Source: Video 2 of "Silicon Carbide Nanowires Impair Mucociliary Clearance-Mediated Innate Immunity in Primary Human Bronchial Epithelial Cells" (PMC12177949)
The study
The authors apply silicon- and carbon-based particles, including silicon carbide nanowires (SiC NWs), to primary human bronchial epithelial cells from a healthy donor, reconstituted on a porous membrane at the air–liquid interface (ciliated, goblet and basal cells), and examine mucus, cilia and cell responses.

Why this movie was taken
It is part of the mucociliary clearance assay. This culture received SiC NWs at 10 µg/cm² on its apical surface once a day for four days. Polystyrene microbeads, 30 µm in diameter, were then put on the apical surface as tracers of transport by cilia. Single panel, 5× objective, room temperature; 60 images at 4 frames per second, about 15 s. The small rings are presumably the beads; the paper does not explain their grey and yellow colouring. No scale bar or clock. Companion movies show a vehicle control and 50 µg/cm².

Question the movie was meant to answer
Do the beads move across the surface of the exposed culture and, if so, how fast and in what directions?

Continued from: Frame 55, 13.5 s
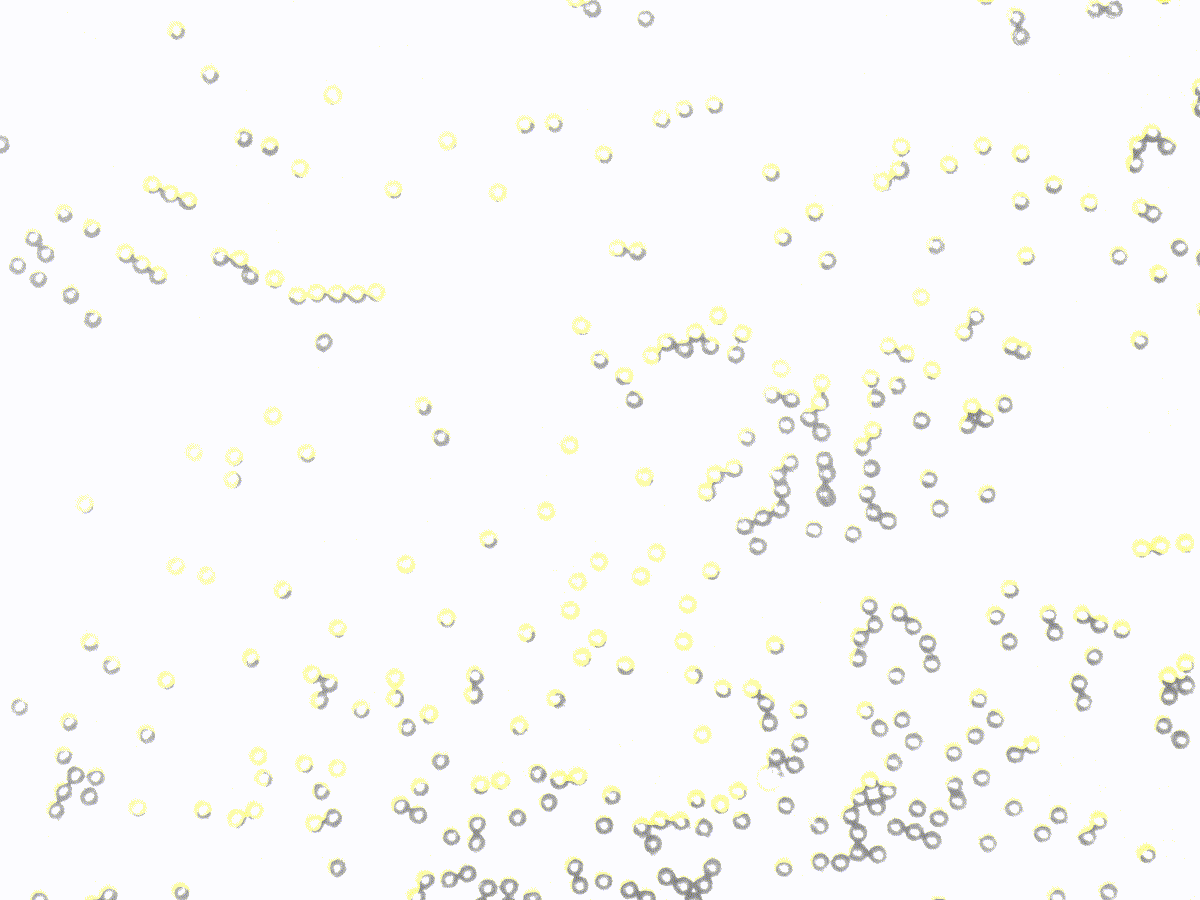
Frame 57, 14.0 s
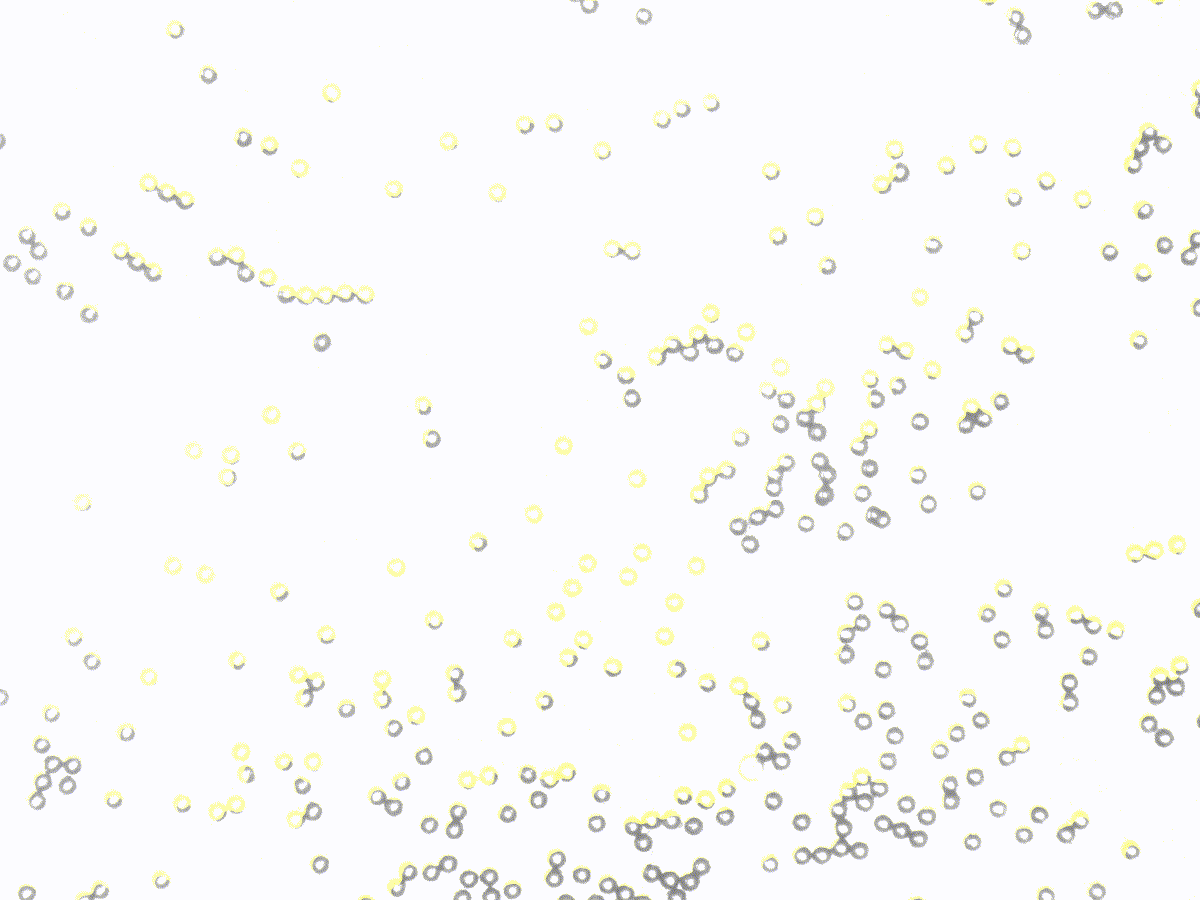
The case for layers moving at different speeds gets stronger. In the upper right, the two beads that met in the counterflow at 13.5 s now slide into nearly full overlap, one still going left at over 30 µm/s and the other right at about 12. Beads on opposing patches at the same level would block each other, so counterflow at different depths fits better.

Near the crowded corner, a wide, faint ring runs left at 50–60 µm/s while sharp neighbours make 35–40. It may be a bead outside the focal plane, or some other round body such as a bubble, so it adds little on which layer is faster.

At the large cluster's base, the newcomer slides into overlap with its neighbour as the bead above detaches, and the left column opens into two chains. The upper-centre stream, now only about 13 µm/s and confined to a short stretch, still stalls at its front.

In the upper left, the row of five, at about 35 µm/s, closes further on the beads ahead. The lower left reaches 75–80 µm/s.

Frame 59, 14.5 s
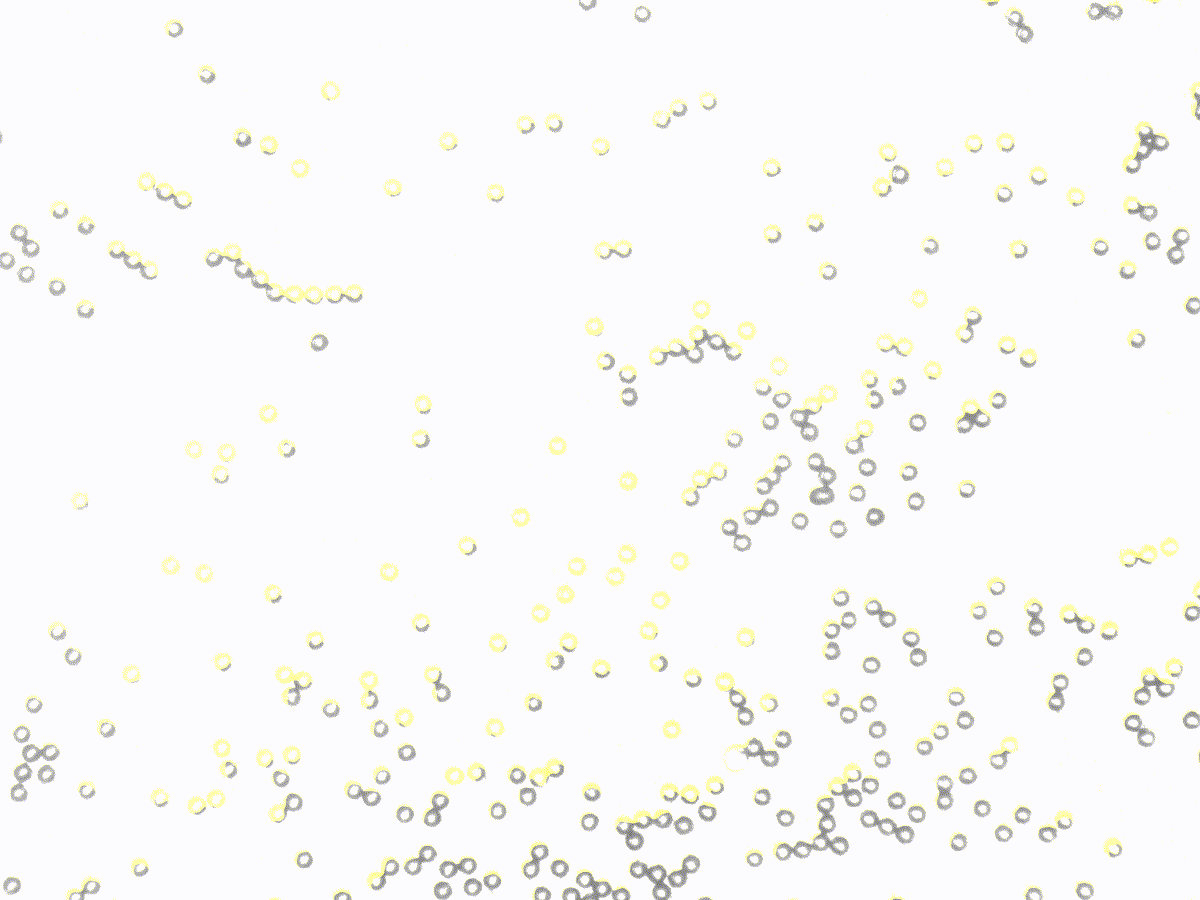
Beads in opposing layers now pass right through each other's positions. In the upper right, the pair that had slid into nearly full overlap at 14.0 s reopens with the leftward bead emerging ahead and its partner behind, still edging right. Opposing patches at one level could not do this, so counterflow at different depths is well supported. At the large cluster's base, the newcomer now lies almost exactly over its neighbour, while an older overlapped pair beside them begins to open sideways.

In the upper left, the row of five runs at nearly 40 µm/s into slower beads, forming a curved chain of nine, a traffic jam where drive falls or drag rises. In the stalled trio, one bead stays put but the other two drift left at roughly 10–20 µm/s, so that patch is slow rather than inert.

In the lower left, a group of beads moves at about 80 µm/s with its arrangement intact, so the flow there is locally uniform. Transport is now vigorous and mostly leftward, with only a remnant running right; only the control can show whether the nanowires contributed to the early disorder.

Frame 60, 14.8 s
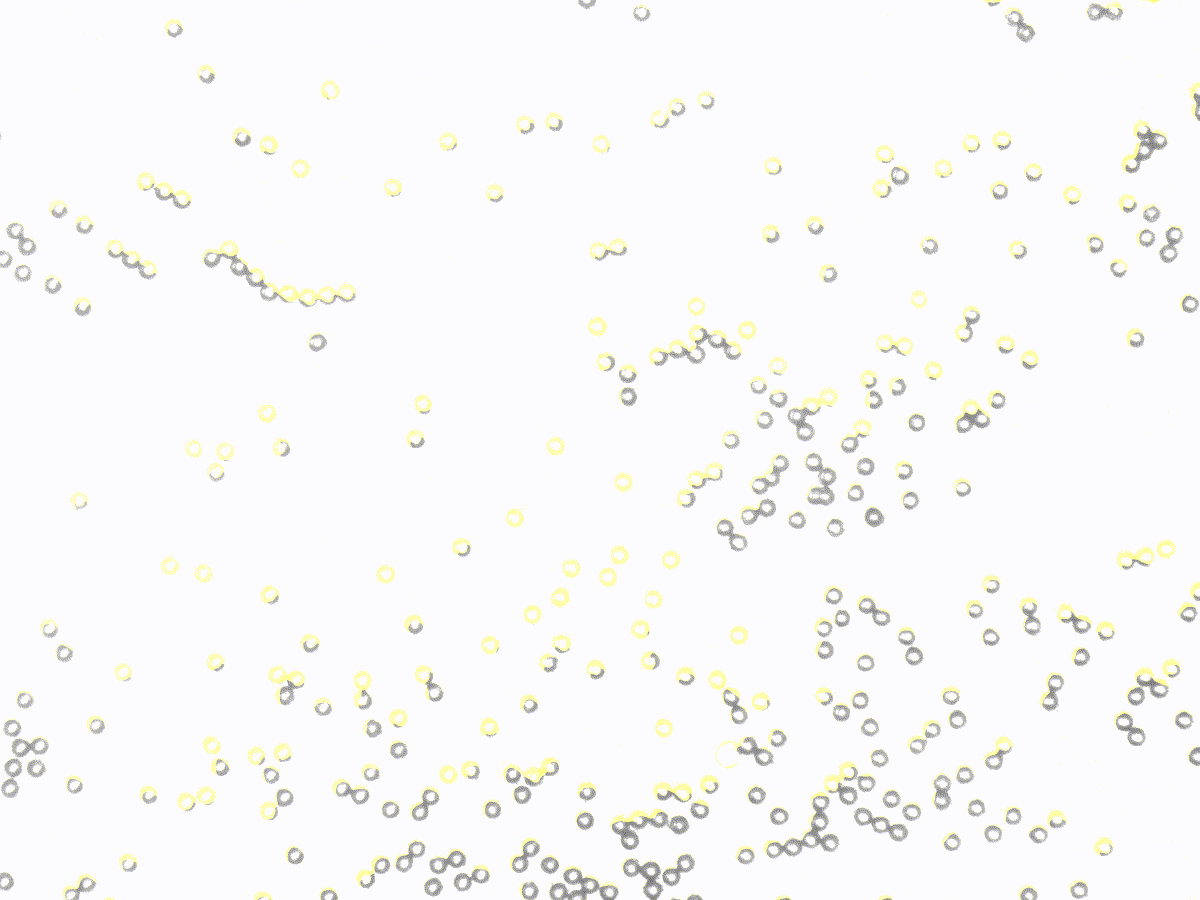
The flow runs on to the last frame, now mostly leftward. In the lower left, beads move at roughly 65–80 µm/s with their spacing nearly intact.

In the upper right, the two beads that passed through each other's positions now part completely, one continuing left and its partner right and downward. At the large cluster's base, an overlapped pair opens sideways into two rings, while the newcomer beside it stays stacked over its neighbour. Both fit beads riding at different depths.

The upper-left chain behaves otherwise: its rear moves left at about 40 µm/s and its front at under 25, yet the beads do not ride over one another. The chain bends slightly instead, so these beads probably share one level and push on each other.

Over 15 s, then, leftward flow in the lower half more than doubled, to about 45 µm/s, while the rightward upper-centre stream weakened and partly reversed. The share of beads moving right fell from about one in five to one in twenty. This dosed epithelium therefore carries beads vigorously, but in a flow still changing its pattern. Whether nanowires caused the early disorder, through cilia or mucus, needs the control.

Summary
In airway epithelium, ciliated cells push mucus through a thin liquid layer, and long-range clearance requires neighbouring cells to beat in a shared direction. On this dosed culture, the surface layer carried beads throughout, presumably driven by cilia that are not visible here. At 2 s the flow was divided: the lower region ran left, the upper centre ran right, and the upper right mostly returned left. Where the streams met, beads stalled, gathered and were rearranged by shear; the large cluster opened from 7 s, so it was not a rigid mucus raft. The main change was gradual: leftward flow in the lower half rose from about 17–19 to 45 µm/s, levelling off near 13 s, while the rightward stream shrank. A row of five upper-left beads ran right until about 3 s, turned, and reached nearly 40 µm/s leftward before jamming into a chain of nine (14.5 s). Beads on the left crept over a patch about 300 µm wide, close to lanes at 70–80 µm/s. In the upper right, beads passed through each other's positions (13.5–14.8 s), which suggests opposing layers at different depths.

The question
The beads do move, from almost zero to about 80 µm/s. The median speed rose from about 14 to 31 µm/s, and the share moving right fell from about 20% to 5%. Comparing 0.0, 3.5, 8.0, 11.0 and 14.8 s shows this; 2.0 s establishes the opposed directions. Speeds are scaled from the 30 µm beads. In the companion movie taken as the control, beads run in one coherent curving stream at a median of about 49–61 µm/s; in the one taken as 50 µg/cm², they hardly move, about 1 µm/s. This culture lies between, slower and less aligned at first, as expected if nanowires impair transport with dose. That is one field per condition, identified only by file order, and the flow here was still changing. It cannot separate cilia from mucus, and residual or convective liquid flow could contribute. In other human bronchial cultures, swirling domains occur without particles (PMC5799192).

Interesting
First, the flow speeds up about twofold at fixed places in the lower half, hardly changes overall in the upper half and reverses in part of the upper centre, so a uniform timing error cannot explain it. The control sped up only about 20%. Cilia beat direction turns by at most about 40° in 24 h in similar cultures (PMC7242329), so the reversal is unlikely to be cilia reorienting. Beat frequency may be rising, mucus loosening, or stirring from bead addition fading. I am confident of the change, not its cause. Record for minutes after adding beads while measuring beat frequency and temperature.

Second, upper-right beads cross at different depths while the upper-left chain pushes and bends at one level. Fully overlapped 30 µm beads need a layer roughly 60 µm deep, so many beads may report bulk liquid, with recirculation above the cilia. Confidence is moderate. Confocal imaging of small beads and labelled mucus would measure velocity at each depth.

Third, the slow patch was not slow from the start: several of its beads first drifted toward the lower left at about 5–15 µm/s. It could mark sparse or misaligned cilia, thick mucus, or a place where flows cancel. Re-image after washing away mucus, then stain cilia, basal feet and mucins and locate nanowires there, comparing with control cultures.

